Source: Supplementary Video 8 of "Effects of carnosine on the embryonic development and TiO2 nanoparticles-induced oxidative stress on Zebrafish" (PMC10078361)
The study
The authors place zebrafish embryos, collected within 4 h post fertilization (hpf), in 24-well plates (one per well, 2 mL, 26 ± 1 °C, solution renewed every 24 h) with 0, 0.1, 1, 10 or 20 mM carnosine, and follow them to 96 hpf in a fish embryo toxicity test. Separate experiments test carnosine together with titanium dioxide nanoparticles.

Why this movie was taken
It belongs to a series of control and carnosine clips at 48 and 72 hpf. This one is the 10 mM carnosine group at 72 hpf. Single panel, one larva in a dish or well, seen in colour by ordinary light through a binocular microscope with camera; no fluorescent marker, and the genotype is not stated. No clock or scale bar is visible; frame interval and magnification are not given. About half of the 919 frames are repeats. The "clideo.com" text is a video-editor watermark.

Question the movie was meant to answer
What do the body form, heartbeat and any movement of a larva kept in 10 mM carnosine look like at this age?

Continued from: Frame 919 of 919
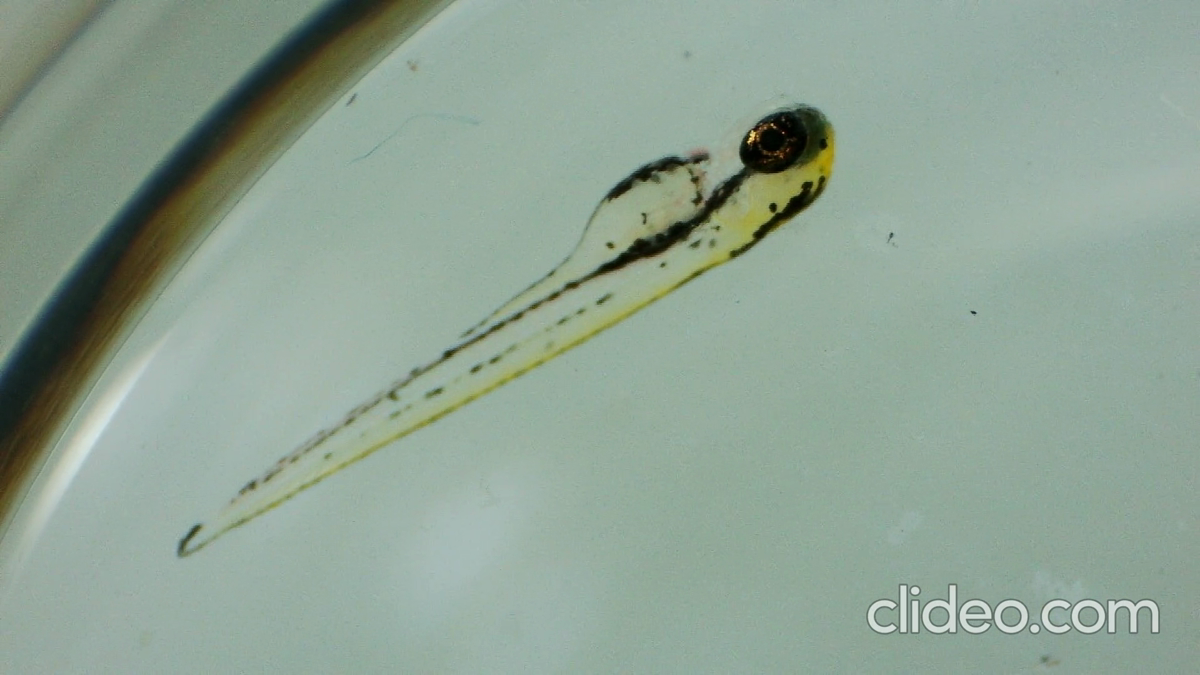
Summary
At 72 hpf, a hatched larva lives on yolk while its heart circulates red blood and hindbrain and spinal circuits drive trunk muscle in brief swimming bouts. In this larva the heart beats throughout. The blood-tinted spot at the front of the yolk fills and empties in alternation with the tissue just dorsal to it, about 168 times from frame 1 to 919, with no missed beat.

The skeletal muscle is nearly silent: no swimming bout or tail flick occurs. The one abrupt movement is a minute twitch of eye and head just after frame 315, under 0.1% of body length, which leaves the tail still. Apart from this, the head creeps toward the back by about 0.8% of body length, fastest at the start, while the tail hardly moves.

Trunk, yolk outline and tissue clarity stay unchanged. Melanophores on the yolk cap and flank look pale for a while as debris drifts across them, then recover. No clock or frame interval is given, so durations are unknown.

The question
The movie answers most of it. Body form is clear in all the frames (for example 1, 499 and 919): the trunk is straight, the yolk tapers into its extension, the eye is well pigmented, and no gross pericardial or yolk swelling is visible. The heart beats regularly. One cycle takes about 5.4 file frames, and the pace changes by only about 3% from start to end, but with fewer than three distinct images per cycle a faster true rate could hide behind this one, and beats per minute cannot be given. For movement, the larva makes one tiny twitch and no swimming, and no touch test was made. One larva cannot show whether 10 mM carnosine has an effect or is harmless.

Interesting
First, the heart cycle spans nearly the same number of file frames in this larva as in the 72 hpf clips at 0.1, 1 and 20 mM (5.4 to 5.6), while the control clip shows one cycle about every 8. The four carnosine larvae may share a pace that does not depend on dose, and the control may beat more slowly, but a different camera rate or a hidden faster beat could also give this. The control's heart also looks a much stronger red, under different light and orientation. Confidence is low. Timed high-speed imaging of several larvae per dose, with red cell counts, would test both.

Second, the slow head movement is not simply drift with the water. It slows down as the particles speed up, and it falls off toward the mid-trunk much faster than a rigid turn about the tail would. Slight settling or rolling of the front of the body, or relaxing postural muscle, fits better; confidence is low to moderate. Tracking larvae in still water, with and without anaesthetic, would separate these.

Third, the eye and melanophores are densely melanised (frames 1–919). Melanin synthesis needs tyrosinase, a copper enzyme, and zebrafish short of copper lose pigment [PMC2576455]; carnosine binds copper. The larva therefore probably kept enough available copper. Confidence is moderate, because partial loss would be missed. Melanin assays across doses, with and without added copper, would test this.

